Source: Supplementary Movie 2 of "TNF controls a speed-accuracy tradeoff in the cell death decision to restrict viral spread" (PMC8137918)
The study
The authors use time-lapse microscopy, modelling and cornea culture to study how macrophages and the cytokine TNF relate to herpes simplex virus-1 (HSV-1) infection and cell death.

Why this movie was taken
It is one of four conditions filmed for comparison (activated, naive or activated TNF-knockout macrophages, or none). Here mouse NIH 3T3 fibroblasts are co-cultured with 50% naive (not activated) mouse bone marrow-derived macrophages and infected with HSV-1 at MOI 1. Left panel: cell nuclei in cyan (the methods use Hoechst 33342, which brightens sharply when a nucleus condenses) and HSV-1 in purple (fluorescently tagged capsid protein VP26). No separate colour for macrophages is described. Right panel: the same field as a map of infection time; darker colours mean infected earlier, lighter colours later, black means no infection. Widefield fluorescence; clock in hours at top left, 0.0 to 67.0 h over 135 frames, about 0.5 h per frame. Scale bar 100 µm.

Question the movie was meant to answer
When and where does viral signal appear in this co-culture, and what happens to the cells over about three days?

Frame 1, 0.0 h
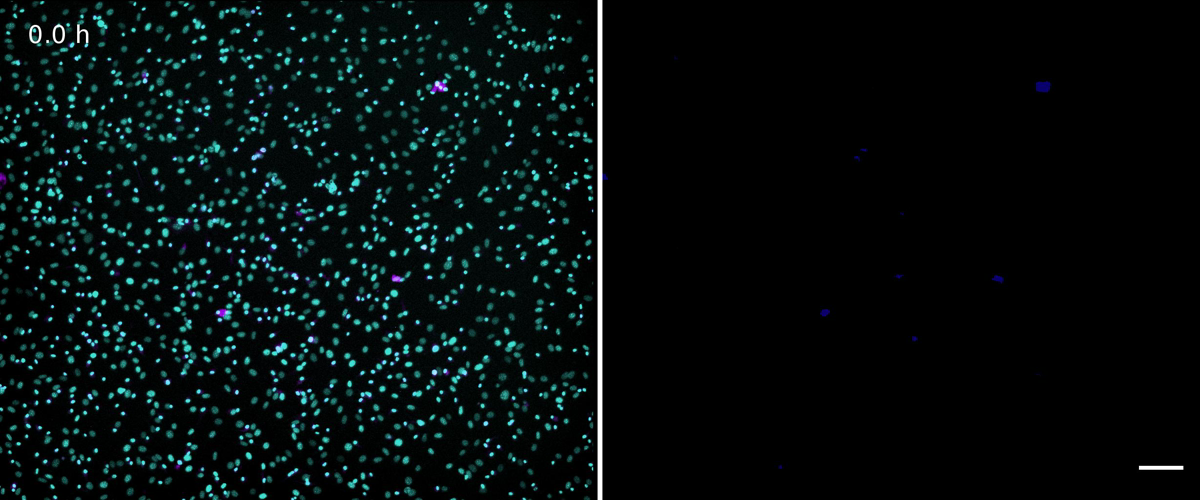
Nearly all cells in this mixed fibroblast-macrophage layer still lack detectable viral capsid protein, so the culture is at, or close to, its pre-replication baseline. HSV-1 enters a cell, sends its genome to the nucleus and expresses genes in a cascade. VP26, an outer-capsid protein, is made late, so a strong tagged signal normally reports productive infection several hours after entry. At MOI 1, Poisson statistics predict that about 63% of cells receive at least one infectious particle if all are equally susceptible, but entry need not lead to replication.

The macrophages can take up virus, sense it and secrete cytokines such as TNF, which can alter neighbours' permissiveness or survival. In other work, mouse bone marrow-derived macrophages did not support HSV-1 replication [PMC2686698], so the fibroblasts are probably the main producers. Being naive, the macrophages probably start with little TNF output.

Hoechst shows two classes of nuclei: larger, dimmer ovals and roughly 500 small, round, bright ones. The matching macrophage-free culture has only about 30 of the small class, so most are macrophages, not dying cells. VP26 signal is confined to a few scattered spots, about ten of which the map scores as earliest infections; several sit beside small, bright nuclei. If the clock starts near inoculation, these are too early for new capsid synthesis and are more likely virus-laden or autofluorescent macrophages, or clumped inoculum.

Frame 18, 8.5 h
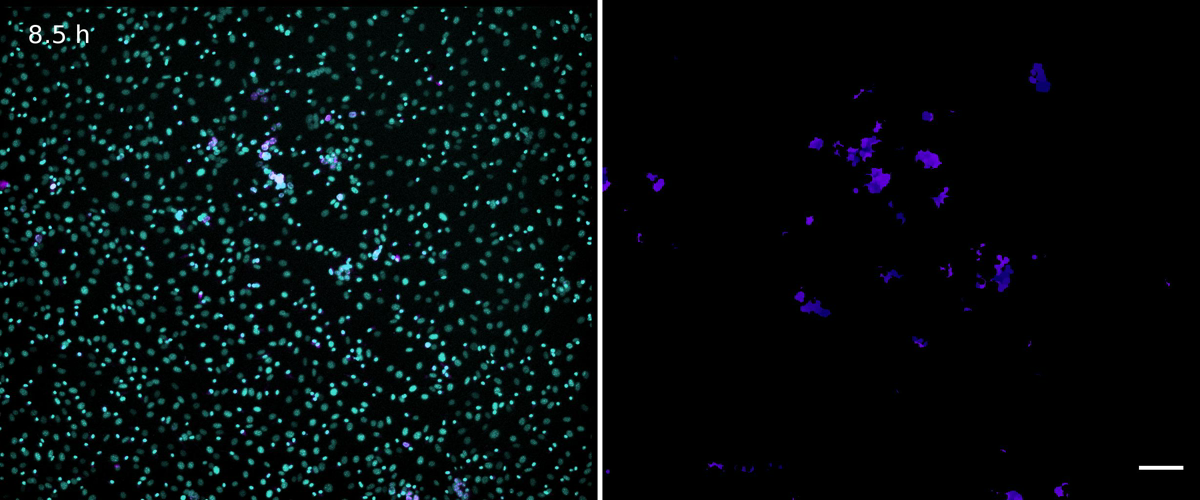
A few clustered cells have now entered late viral gene expression, while most of the layer stays VP26-negative. Faintly VP26-positive nuclei are already recognisable by about 2 h, mainly in one upper-central patch, and more appear nearby and at scattered sites by 8.5 h. Two hours is very early for a late protein, so the clock probably starts some hours after inoculation.

Several of these nuclei are ring-like, as expected when viral replication compartments push host chromatin to the nuclear rim. Larger, fibroblast-type nuclei also gather into tight clumps, one with little VP26. Another clump, VP26-positive, becomes very bright in Hoechst from about 6.5 h, which suggests rounding and condensation, though stacked nuclei would also look bright. Cell fusion, rounding or macrophages converging on infected cells could each contribute to the clumping.

The original bright spots shift position without clearly brightening, supporting carried virus or debris; their early growth on the map partly records movement. The few positive cells fall far below the 63% Poisson estimate, suggesting that many cells are slow to express virus, resist it or received none. The macrophage-free companion field is just as sparse at this time, so macrophages need not be the reason; even fibroblast cultures alone contain abortively infected cells [PMC6570482].

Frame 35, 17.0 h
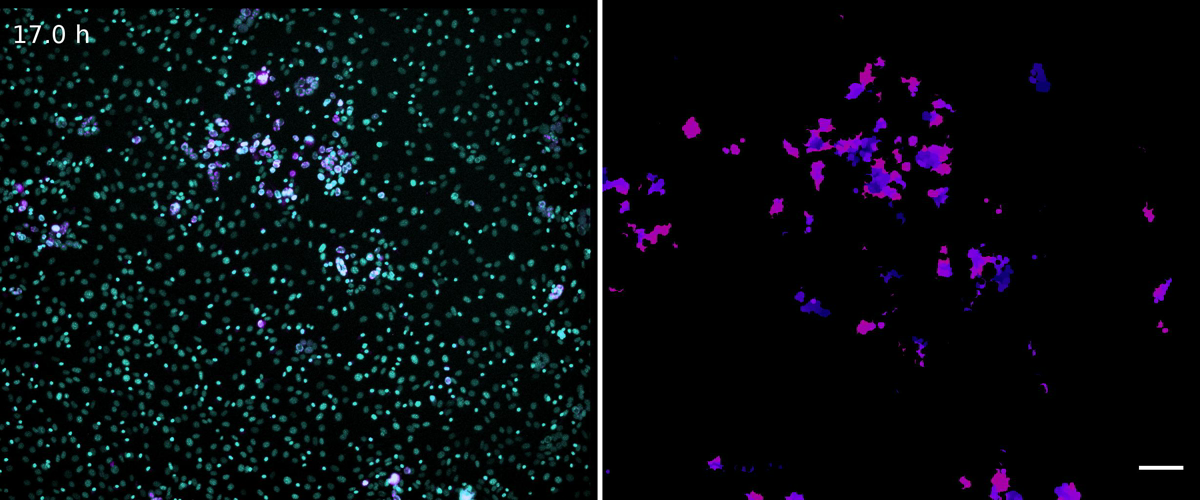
HSV-1 is now probably spreading locally: infected cells are becoming multicellular foci while most of the layer stays VP26-negative. New positive nuclei appear mainly beside existing ones, slowly until about 13 h and faster by 15-17 h. That fits a second replication round, since release of progeny can begin about 12 h after infection in other cells [PMC3432071]. Slow starters from the inoculum could add the isolated new sites, including several at the right side, but would not by themselves explain the clustering.

Many nuclei in the foci are VP26-positive rings, consistent with replication compartments displacing chromatin. Some pack into rosettes of larger, fibroblast-type nuclei, and similar rosettes form in the macrophage-free companion culture, so they probably arise by virus-driven fusion rather than as macrophage giant cells. Collapse has begun: one rosette in the upper focus gains VP26 and contracts into a round, very bright mass between 12 and 13 h, and an elongated VP26-filled group follows at 17 h. The very bright clump of 8.5 h breaks apart between 8.5 and 9.5 h, leaving separate nuclei and loose VP26 fragments, as if an infected cell ruptured or was pulled apart.

Away from the foci there is no wave of death. Nuclei have risen by about 15% since 0 h, probably because uninfected fibroblasts are dividing.

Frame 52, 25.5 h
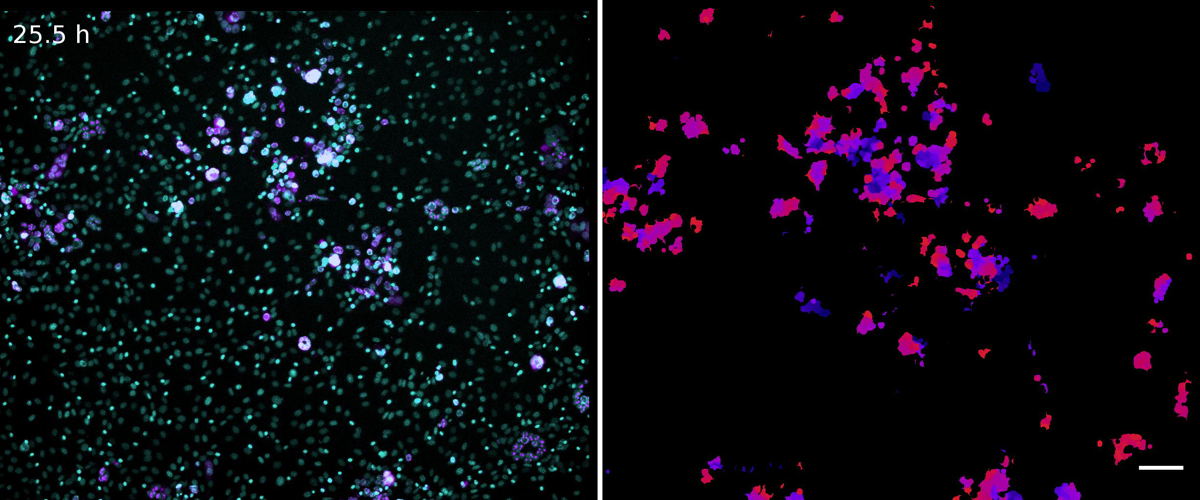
Infection keeps spreading outward from established foci while more infected clusters collapse, and macrophages now gather on some of the dying masses. VP26 appears progressively in nuclei bordering the large upper focus, the left-edge focus and the central one, while the separate sites along the right side multiply. Those sites could be seeded by released virus, by moving infected cells or by slow starters.

Several clusters show a sequence: nuclei gather into a rosette with little VP26, gain VP26 over a few hours, then some shrink into one compact, very bright mass, as two rosettes do by 21.5 and 24.5 h. Nuclei sharing a ring favour cell fusion, though membranes are not visible. The compact masses suggest rounding with chromatin condensation, although stacking adds brightness and the death pathway cannot be read here.

Two compact masses in the upper focus acquire small, bright, macrophage-type nuclei at their edges by 25 h. By 25.5 h both have lost most of their VP26 while Hoechst stays bright, probably because their membranes failed and soluble VP26 escaped. Whether the macrophages attack the cells or arrive because they are dying is not shown.

Gaps open inside the upper focus as cells retract or detach. Much of the layer, especially below centre, remains VP26-negative, so neither infection nor obvious death is yet culture-wide.

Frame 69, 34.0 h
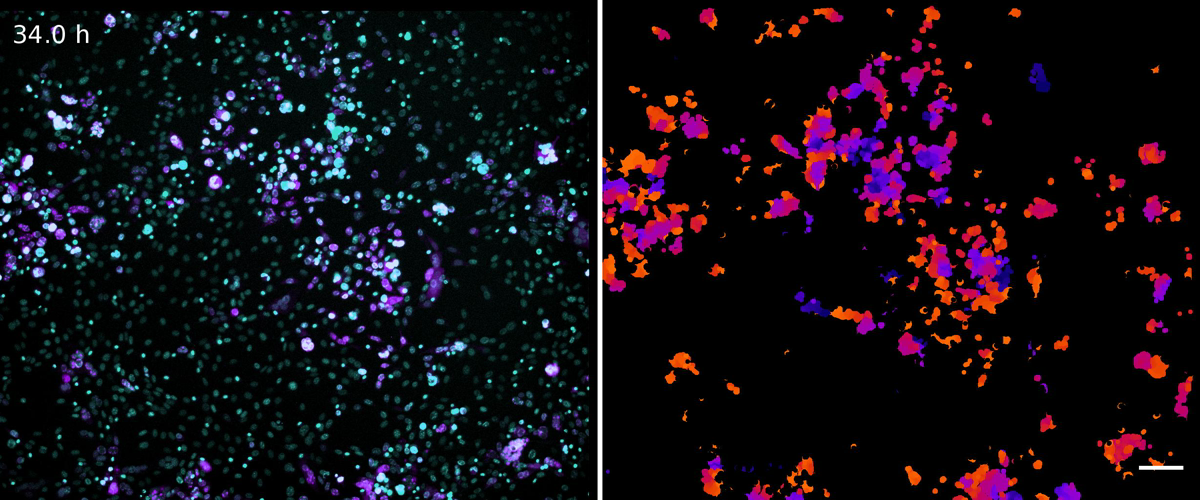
Infection is still advancing from established foci while infected multinucleate clusters collapse, rupture and are sometimes cleared. The central focus expands mostly downward and the left-edge focus thickens, as newly VP26-positive nuclei appear at their borders. A separate lower-left site appears by about 30 h, perhaps seeded by released virus or a late starter. In the lower layer, nuclei with at least faint VP26 rise from about one in eight at 30 h to one in four by 34 h, but most remain negative.

Beside the central focus, an elongated group of nuclei accumulates VP26 from 28.5 h, with diffuse signal filling the space between them. That shared signal strengthens the case for a syncytium, although membranes remain unseen. Rosettes hold their form for hours, then contract quickly: one ring becomes a compact, very bright mass between 30 and 30.5 h, and a larger cluster on the right contracts at 32-32.5 h. By 33.5 h the collapsed ring has lost most VP26 while its nuclei stay bright, as expected if the cell membrane ruptured.

Macrophages probably remove some of these corpses. The two masses in the upper focus break up among small, bright nuclei and are gone by 28.5 h. Another on the right loses VP26 and loosens at 29 h and is gone by 31 h, leaving small, bright nuclei that carry VP26 specks.

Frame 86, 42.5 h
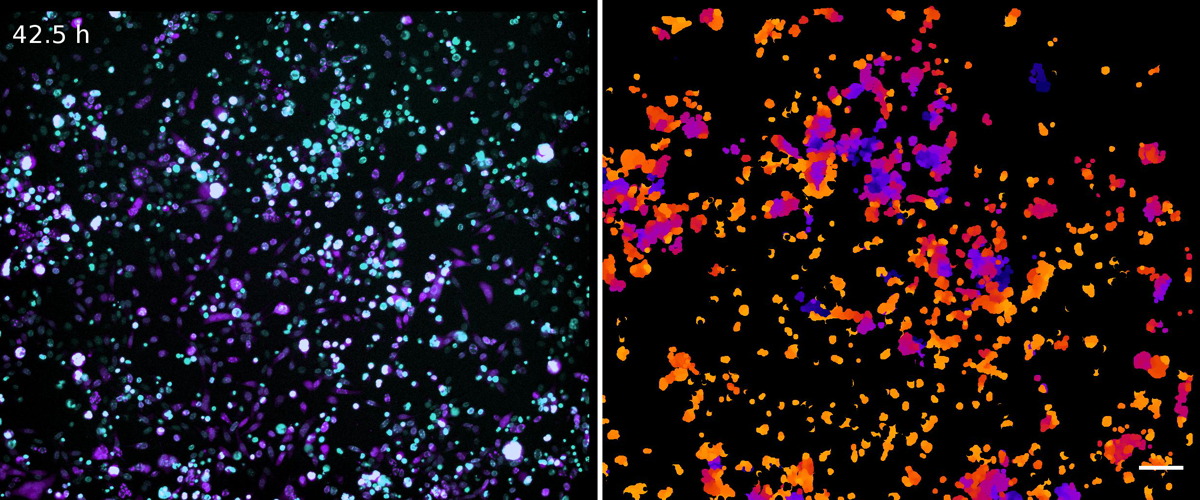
Infection has switched from edge-by-edge growth of foci to widespread seeding of single cells. The share of lower-layer nuclei with at least faint VP26 rises from about one in four at 34 h to more than half by 38 h and nearly three quarters by 42.5 h, often separated from the foci by negative neighbours. The infection map lags, scoring many of these cells only from 37 h or later. Progeny released by ruptured clusters and carried through the medium would explain this, with entry probably occurring hours before VP26 appears. Very slow starters or fading antiviral protection could contribute. Either way, many of these cells were permissive, which weakens lasting resistance as the reason they stayed negative.

Many newly positive cells are spindle-shaped, with VP26 apparently extending beyond the nucleus, suggesting they are fibroblasts. Multinucleate clusters keep collapsing: the lower-right one is a compact, very bright mass by 34.5 h, and the lower-left ones contract within about half an hour, by 40.5 h.

In the upper right, about half of the nuclei also gain at least faint VP26 by 42.5 h, although the map scores only about one in five. Condensed, bright nuclei become more numerous there, and most of the increase is in nuclei larger than the macrophage class. They are therefore more likely dying fibroblasts, some weakly infected, than macrophages.

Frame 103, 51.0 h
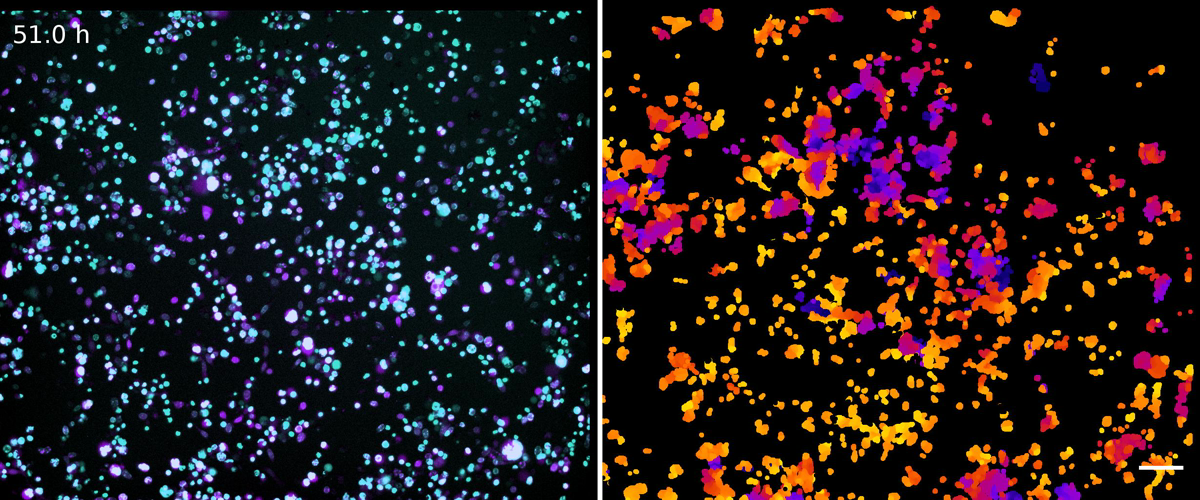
Late infection is now giving way to layer-wide cell death. Many spindle-shaped, VP26-positive cells that filled the lower layer at 42.5 h persist to about 45.5 h, then retract and round up. By 49.5-51 h, small, very bright Hoechst nuclei dominate there, some beside compact VP26 remnants. This fits cytopathic shrinkage and chromatin condensation hours after late gene expression, although the death pathway remains unreadable.

One large syncytium-like mass on the upper right shows how such a cell ends. Its VP26 falls to about the level of Hoechst overlap within one half-hour step at 43 h, while its clustered nuclei stay bright until about 45.5 h and then fade in place by 51 h. Sudden membrane rupture followed by slow loss of DNA stain explains this better than detachment or engulfment. Weakening VP26 elsewhere could have the same cause, though intense Hoechst could mask it in the overlay.

New single-cell infections still appear between foci, but some late growth on the map probably records infected cells moving or changing shape.

In the upper right, fibroblast-sized nuclei condense, some within about an hour, while macrophage-sized bright nuclei stay similar in number. Most are never scored on the map, yet nearly half of all nuclei there carry at least faint VP26, so many deaths probably follow weak or late infection; bystander killing, for example by TNF, could add to them.

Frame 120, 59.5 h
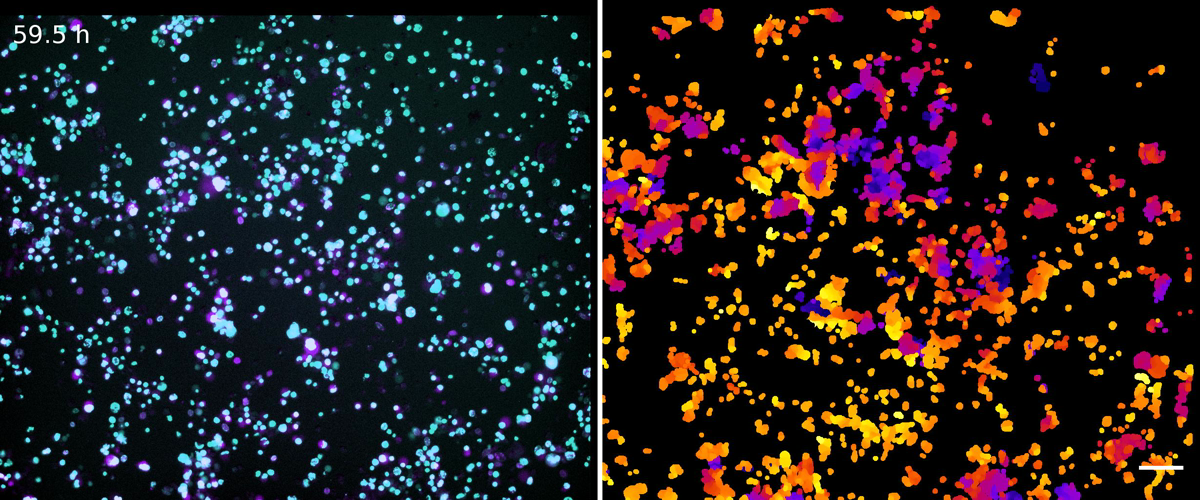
The infection is burning out: few new cells reach late gene expression, and the layer is mostly condensed, probably dying or dead cells. The infection map gains only scattered late sites, and many dim, oval VP26-positive nuclei still visible at 51 h fade or give way to small, intensely Hoechst-bright bodies. Loss of permissive hosts would explain both changes, with VP26 leaking or degrading after nuclei fail; bleaching could add to the fading.

Left of centre, a loose chain of infected cells draws together between about 52.5 and 55 h, then stays a compact, bright clump, and a VP26-filled bulge begins to swell at its side by 59.5 h. Retraction, detachment or engulfment by macrophages could cause the gathering. Late map growth there therefore partly records moving infected material.

The very bright lower-right mass repeats the rupture sequence: VP26 halves between 51.5 and 52 h while Hoechst remains bright, then the nuclei fade in place between about 54.5 and 57 h, leaving a faint ghost. No macrophage gathering is evident around it. Most condensed nuclei elsewhere stay put, so macrophage clearance now lags far behind death, perhaps because the macrophages themselves are dying or overwhelmed.

The upper-right cells remain condensed and mostly unscored, and the weak VP26 seen there is fading too.

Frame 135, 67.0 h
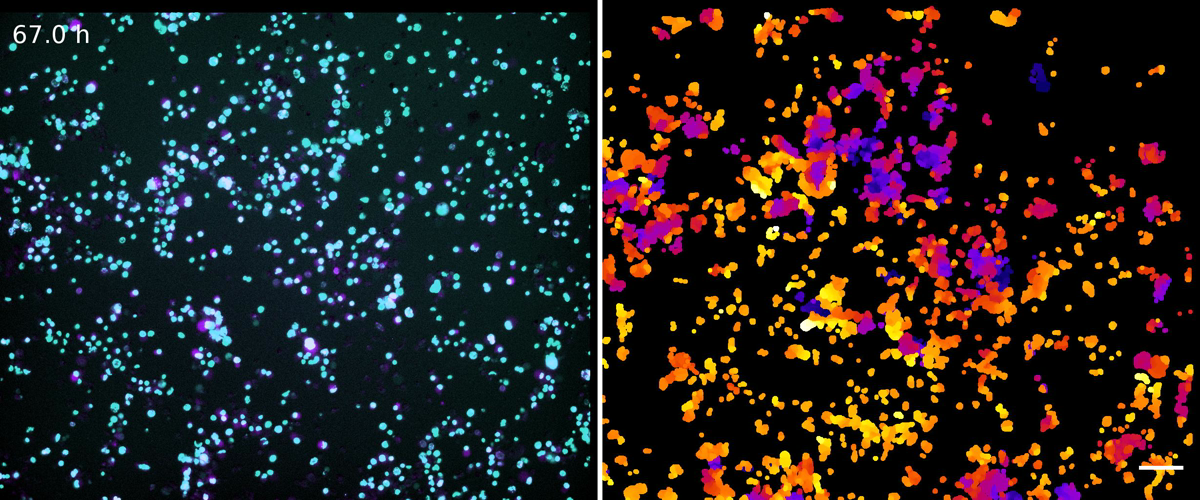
The culture has reached an endpoint: late viral gene expression has nearly stopped, probably because few living, permissive hosts remain. The infection map gains only a few latest-time patches, mostly beside the upper focus and the left-of-centre clump. Most condensed nuclei keep their positions and brightness, so there is no regrowth and little clearance, while VP26 continues to dim.

In the upper focus, a diffuse VP26 halo beside a bright nuclear mass persists to 64 h and is gone in the next half-hour, while the nuclear mass stays in place. That suggests a dead cell or syncytium abruptly lost its remaining soluble contents rather than detaching.

Beside the left-of-centre clump, scattered small nuclei draw together between about 60.5 and 62.5 h and the clump's upper part shifts, then both are almost still to 67 h. A few surviving cells, possibly macrophages, could be moving there. The VP26-filled bulge at the clump's side grows until about 63 h, so the latest map patch is probably displaced infected material rather than a new infection.

Naive macrophages therefore did not prevent eventual spread here. The macrophage-free companion field ends with a similar mapped area, about 28% against 27% here, so they did little to limit it. The upper-right cells remain condensed and mostly unscored.

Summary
HSV-1 enters fibroblasts, replicates in their nuclei and makes the capsid protein VP26 late, so VP26 marks productive infection hours after entry. Macrophages can take up virus and secrete antiviral or death-promoting cytokines. They carry no label, but the small, round, bright nuclei, almost absent from the macrophage-free companion culture, are mostly theirs early on.

At 0 h, nearly all cells lacked VP26, and the few bright spots were probably carried virus, debris or autofluorescent macrophages. Faintly positive nuclei appeared from about 2 h. By 17 h they formed separate foci, which grew through neighbouring cells until about 34 h. Within the foci, nuclei gathered into rosettes, gained VP26 and often collapsed into compact masses, the first at about 12.5 h. Many masses then lost VP26 abruptly, as if they ruptured; between 25 and 31 h some vanished among macrophage-type nuclei. From about 34-38 h, single infected cells arose across the previously negative layer, probably seeded by released virus. Between 45 and 51 h these cells rounded up, and condensed, Hoechst-bright nuclei came to dominate. By 59.5 h few new infections appeared and VP26 was fading. At 67 h the layer was mostly condensed nuclei, with no visible regrowth and little clearance.

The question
The movie answers when and where VP26 appears clearly, and what happens to the cells partly. VP26 began in a few foci (17 h), expanded around them (34 h) and then filled much of the remaining layer as scattered infections (42.5-51 h), with little added by 67 h. The map both lags and under-scores faint VP26, and some of its late growth is moving infected material. The cells' fate is widespread nuclear condensation, which most likely means death; Hoechst alone cannot confirm death or identify its pathway. Naive macrophages did not prevent spread and hardly slowed it: mapped infection reached half its final area at 33 h here and 31.5 h without macrophages, ending at 27% and 28% of the field. The companion fields end at 4% with activated macrophages and 28% with activated TNF-knockout macrophages, so restriction appears to need activation and TNF. These are single fields.

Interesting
1. Nuclei gathered into rosettes, some before VP26 was strong, and later collapsed together. Rosettes also form without macrophages, so macrophage giant cells cannot be the general explanation, and I am fairly confident in virus-driven fusion of fibroblasts. Membrane dyes and cytoplasmic mixing between differently labelled cells would test it.

2. Spread changed from focal growth to scattered seeding at about 34-38 h. The pattern is clear, but release from ruptured clusters is only a probable cause, since slow starters or waning antiviral protection could contribute. Neutralising antibody or a viscous overlay should suppress the scattered phase if free virus drives it, and timed supernatant titres should rise before it.

3. In the region beyond the large founding focus, most nuclei that condensed by 51 h were never scored as infected. They are mainly fibroblast-sized, and about half of the nuclei there carried at least faint VP26 at 42.5 h, so weak or late infection explains part of the mismatch. Bystander death may explain the rest. Imaging stress alone is unlikely, because the activated-macrophage companion shows no comparable condensation by 51 h. An immediate-early viral reporter, death-pathway dyes and TNF blockade would separate these.

4. Ruptured masses were cleared within hours at 25-31 h but faded in place at 45-57 h. Macrophages may engulf early corpses and later be overwhelmed or die; a macrophage marker and a death dye would test this.

